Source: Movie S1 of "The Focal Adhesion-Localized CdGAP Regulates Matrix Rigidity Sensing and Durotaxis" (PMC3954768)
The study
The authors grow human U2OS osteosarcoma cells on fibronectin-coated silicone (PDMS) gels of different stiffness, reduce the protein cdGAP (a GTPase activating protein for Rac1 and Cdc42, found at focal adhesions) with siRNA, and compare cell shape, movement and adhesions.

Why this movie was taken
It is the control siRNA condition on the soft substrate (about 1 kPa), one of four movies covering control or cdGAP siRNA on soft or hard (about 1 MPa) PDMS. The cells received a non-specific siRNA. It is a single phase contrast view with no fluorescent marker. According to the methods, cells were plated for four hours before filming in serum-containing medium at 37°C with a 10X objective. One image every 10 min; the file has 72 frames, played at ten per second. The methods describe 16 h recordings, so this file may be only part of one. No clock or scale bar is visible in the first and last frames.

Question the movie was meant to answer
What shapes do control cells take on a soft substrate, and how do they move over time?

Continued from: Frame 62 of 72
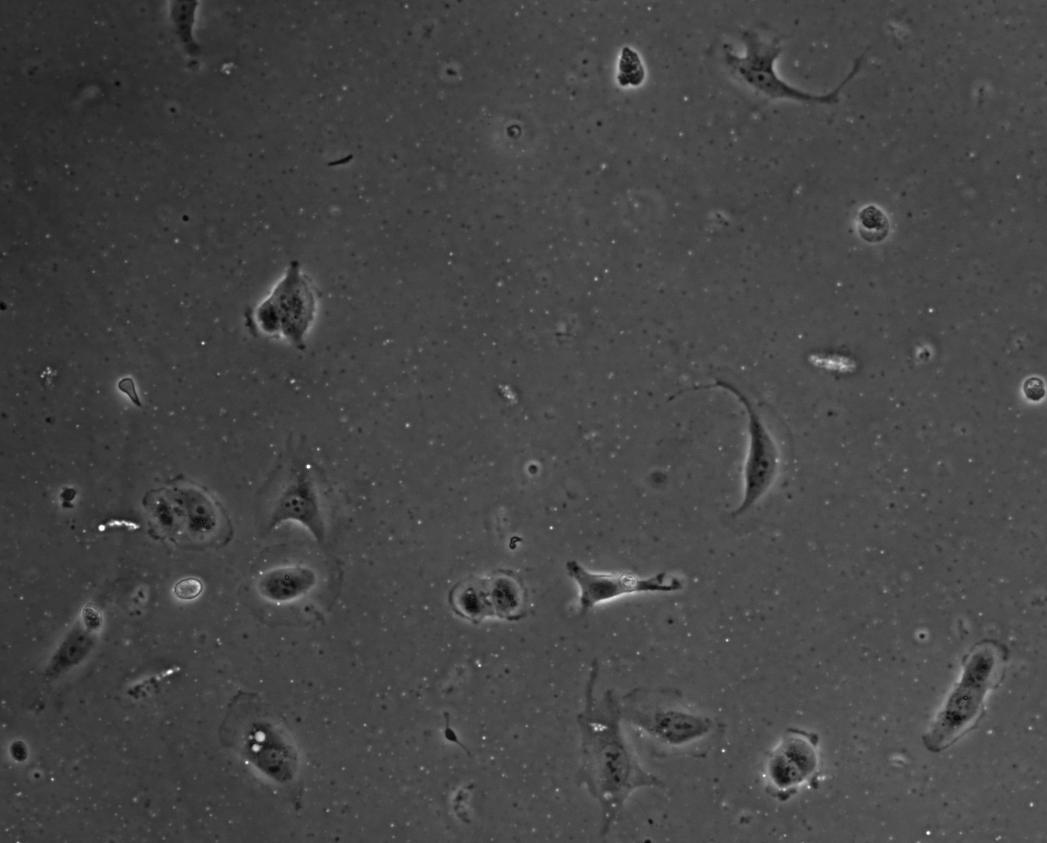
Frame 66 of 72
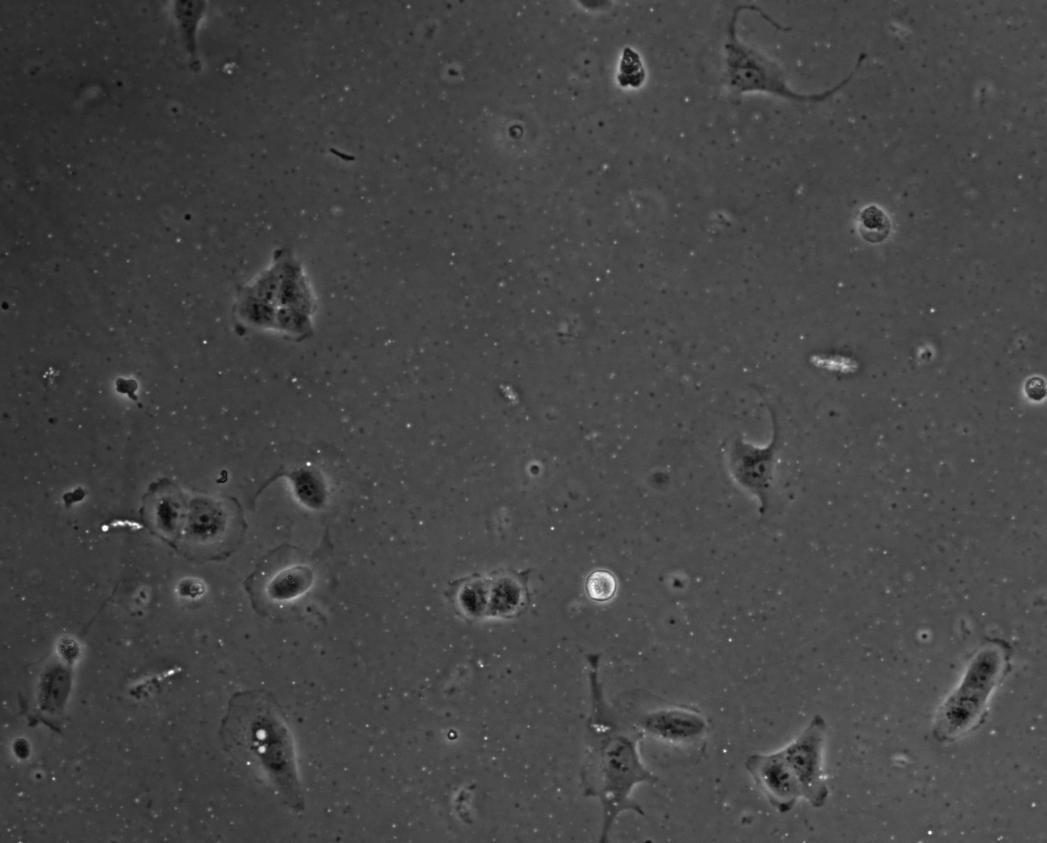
Division here probably yields two daughters that stay pressed together while adhesion recovers. The lower-right pair widens by frame 66 into two spread bodies along its bright seam. The first-divided cell, nearly 8 h after cleavage, shows two rounded bodies with a faint boundary inside its shared lamella by frame 66. The upper-left outline likewise shows a bright cleft at frame 64 and flattens into two apposed bodies, though its history leaves it unclear whether these are daughters or the two cells that overlapped earlier.

The multi-process cell abandons its migratory axis: it pulls in its arms by frame 63 and is a phase-bright sphere from frame 64. Mitotic entry is possible, but so are detachment and death while no cleavage is seen. The shrunken body of the former crescent cell loses its brightness by frame 65, probably as its membrane fails.

The centre-right cell's travel was brief. Its crescent straightens and its tail shortens by frame 65, then a new concave edge forms on another side. Left of centre, the spindle's rear arc deepens until one arm disappears by frame 66 while the other persists as a tail, consistent with myosin II tension overcoming one anchor first.

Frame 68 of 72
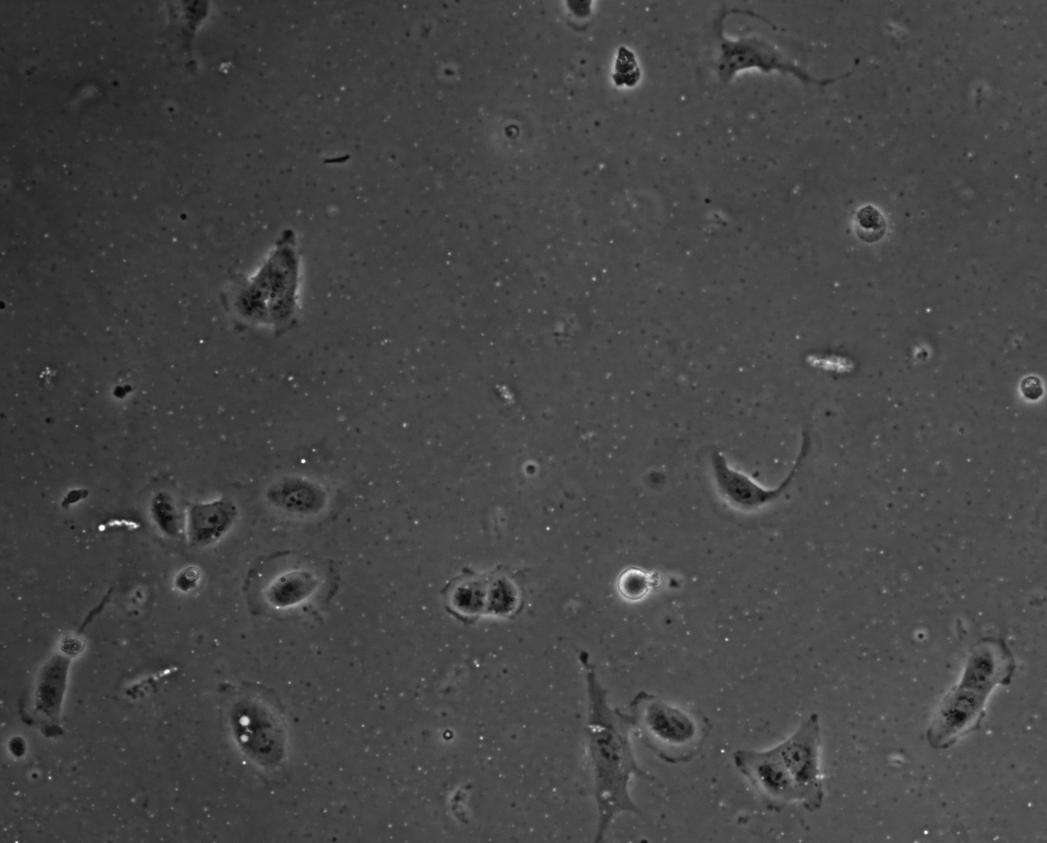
The first division now proves complete, nearly 8 h after cleavage. The two bodies that shared one outline left of centre lose most of their common lamella and face each other across a straight bright gap by frame 68, each with its own concave or curved edge. They were overlapping daughters, not one binucleate cell, and recovered tension and adhesion are probably pulling them apart.

Tail release elsewhere erases polarity within a frame or two. The spindle left of centre loses its remaining tail by frame 67 and is a compact oval by frame 68, so the arm that outlasted its partner held only briefly. The vacuolated cell near the lower left likewise gives up its tapered end, showing a blunt edge before rounding into an oval.

The centre-right cell instead builds a new axis: it withdraws its pointed end, draws a concave edge between two arms by frame 67, and becomes a crescent with one long tail, probably because myosin II tension is resisted by adhesions at the arm tips.

The rounded multi-process cell shifts sideways, so it is weakly held. It has not cleaved after at least 40 min as a sphere; a granular lobe at its edge could be a bleb or its apoptotic passenger, leaving mitosis unproven.

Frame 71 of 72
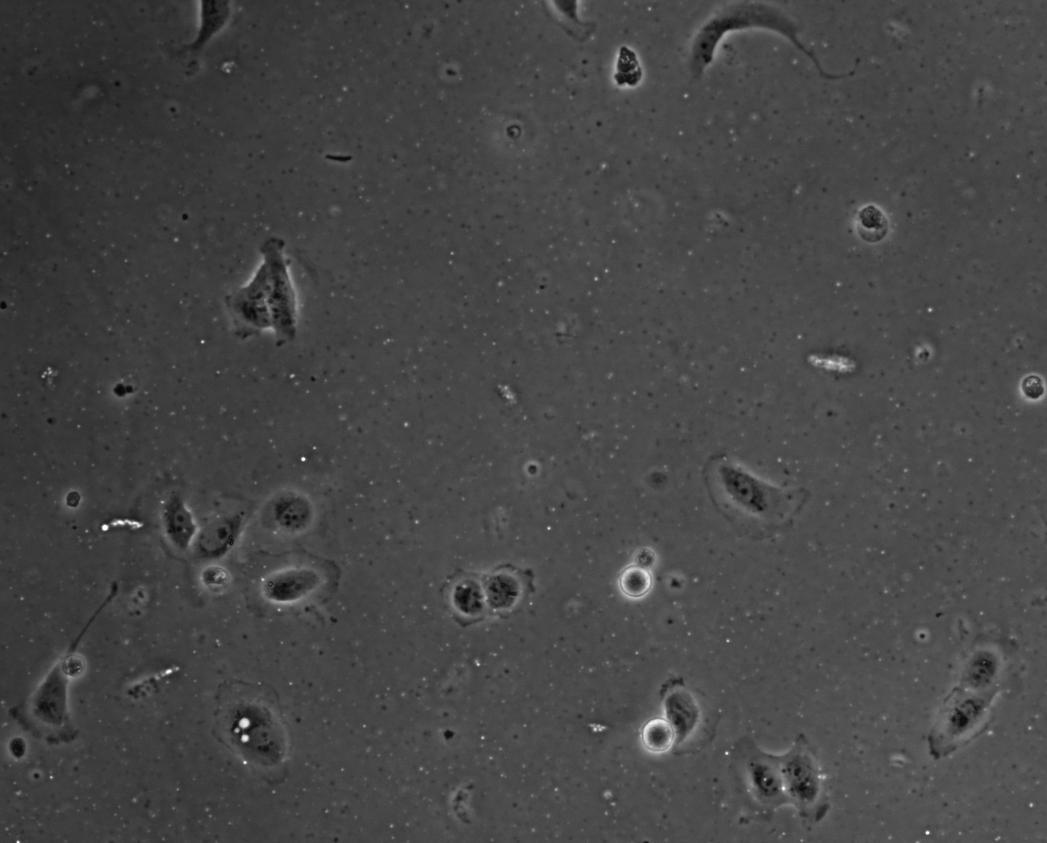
The large spindle near the lower edge probably enters mitosis. It narrows by frame 69, then withdraws both arms into a phase-bright oval by frame 70 and a smooth sphere by frame 71; without cleavage, simple detachment remains possible. Its neighbour loses its lamella during that collapse, perhaps tugged through their contact, then respreads away from the sphere within 10 min.

The daughters of the first division pull their facing edges into concave arcs and swing apart, still touching at one point by frame 70.

The centre-right cell again gives up its axis. A lamella widens along its convex side while the tail shortens, and by frame 71 protrusion has spread around most of it, probably because tail release freed tension. The top-edge cell instead consolidates into a smooth arc with a concave rear and persistent tail.

The multi-process cell has stayed spherical for about 70 min without cleaving, whereas the spheres that did divide here cleaved within about 30 min and were slightly wider, so detachment or mitotic delay gains weight. The granular lobe pivots around it, favouring an apoptotic passenger over a bleb. The upper-left and lower-right bodies keep distinct seams.

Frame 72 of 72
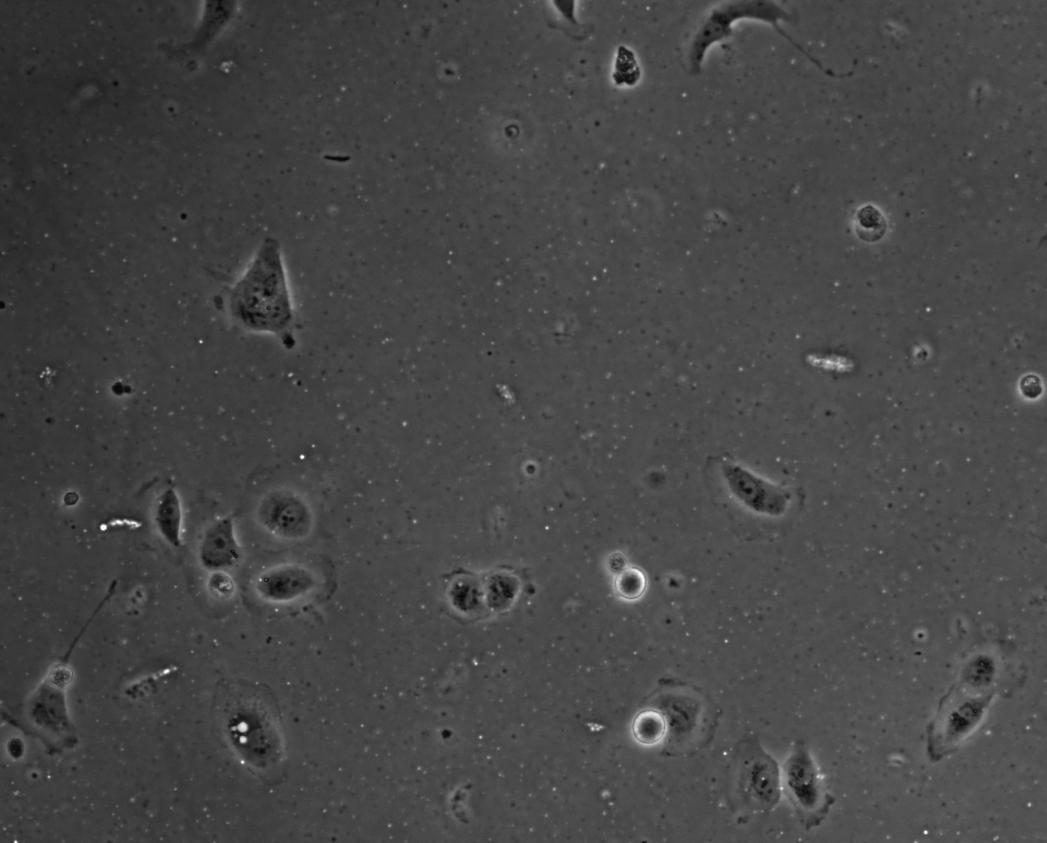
The last 10 min repeat the pattern of the whole movie: protrusion, tension and release reset cell shape faster than they move cells. The top-edge cell draws its body out of its tail, leaving a thin thread with the tip still anchored. The neighbour of the newly rounded cell spreads a lamella all around and loses its polarity, while the sphere stays uncleaved at its edge. The centre-right cell contracts into a curved bar with only a faint lamella, another short-lived protrusion.

Two divisions visibly resolve into separate cells. The lower-right daughters lose their concave bridge and face each other across a bright gap, less than 3 h after cleavage, and the first-divided daughters left of centre are now clear of each other, one narrow and one triangular, about 8 h after theirs. The upper-left bodies instead lose their seam and become one triangular outline, so overlap or binucleation remains possible there.

The multi-process sphere ends uncleaved after about 80 min, its fate unresolved.

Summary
U2OS cells grip fibronectin through integrins, push out lamellae by actin assembly (probably Rac1/Cdc42-driven) and pull in their rears with myosin II. Over about 12 h on the soft gel, release of anchors set the pace: cells held a shape for tens of minutes, then collapsed or repolarised within 10 to 20 min. The long spindle lost both tails by about 30 min. The multi-process cell tore an arm at about 220 min, reversed polarity at 320 to 340 min, travelled briefly after about 500 min, and was an uncleaved sphere from 630 min. The left discoid cell barely moved throughout.

Four cells rounded and cleaved, at about 200, 210, 410 and 540 min. Each pair then shared one outline, but the first and last have parted by frame 72 and the other two show two bodies, so overlapping daughters fit better than failed furrows. The upper pair, separate at first, overlapped into one outline and rounded at 520 min; its cell number is unclear. Other cells blebbed and shrank, consistent with apoptosis, including the crescent cell that had migrated earlier (frame 41).

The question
Control cells on the soft gel have no fixed shape. They switch among lamella-ringed discs or ovals, tailed spindles, crescents with a taut concave rear and branched forms (frames 1, 24, 44, 59). They reshape far more than they travel: the centre-right nucleus advanced about 0.6 of a cell length in 50 min (frames 58–63), yet ended less than one cell length from its start. Directed movement was brief (frames 17–21, 56–63).

The movie answers the question partly. Shape changes are clear, but speed and persistence need tracking of more cells and a scale. It cannot show an effect of stiffness or cdGAP without the other three movies.

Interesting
1. Daughters share one outline long after cleavage: the first pair parts after about 8 h (frames 21–68), the right-edge pair shows two bodies only late (frames 22–72), and the lower-right pair parts within 3 h. A control cell dividing on the hard substrate (Movie S2) also kept one outline and parted about 5 h after cleavage, so softness alone need not explain it. Slow parting is fairly certain; whether abscission itself is late is unknown. Dermal fibroblasts can fail abscission on soft gels [PMC4571092]. Histone and midbody markers, compared across stiffness, would decide.

2. Tips can outlast their processes: arms tear, leaving anchored fragments (frames 13, 24, 49), and one tip regrew a lamella (frames 33–35). One left-edge cell tore in two (frames 25–26), and the piece without a visible nucleus stayed stretched for over 3 h before collapsing (frame 47). Tip adhesions may be stronger than the process and retain protrusive signals. The tearing is fairly certain, the signalling a guess. A nuclear dye, paxillin imaging with a Rac1 sensor and myosin inhibition would test it.

3. Living cells carry granular bodies for hours: one at the left edge from the first frame, and one probable apoptotic remnant (frames 37–72). The remnant lay within its carrier's outline at frame 59 but appears outside at frame 72, suggesting surface tethering over completed engulfment. Carriage is likely; the mechanism is unknown. Annexin V and a pH-sensitive dye would separate them.

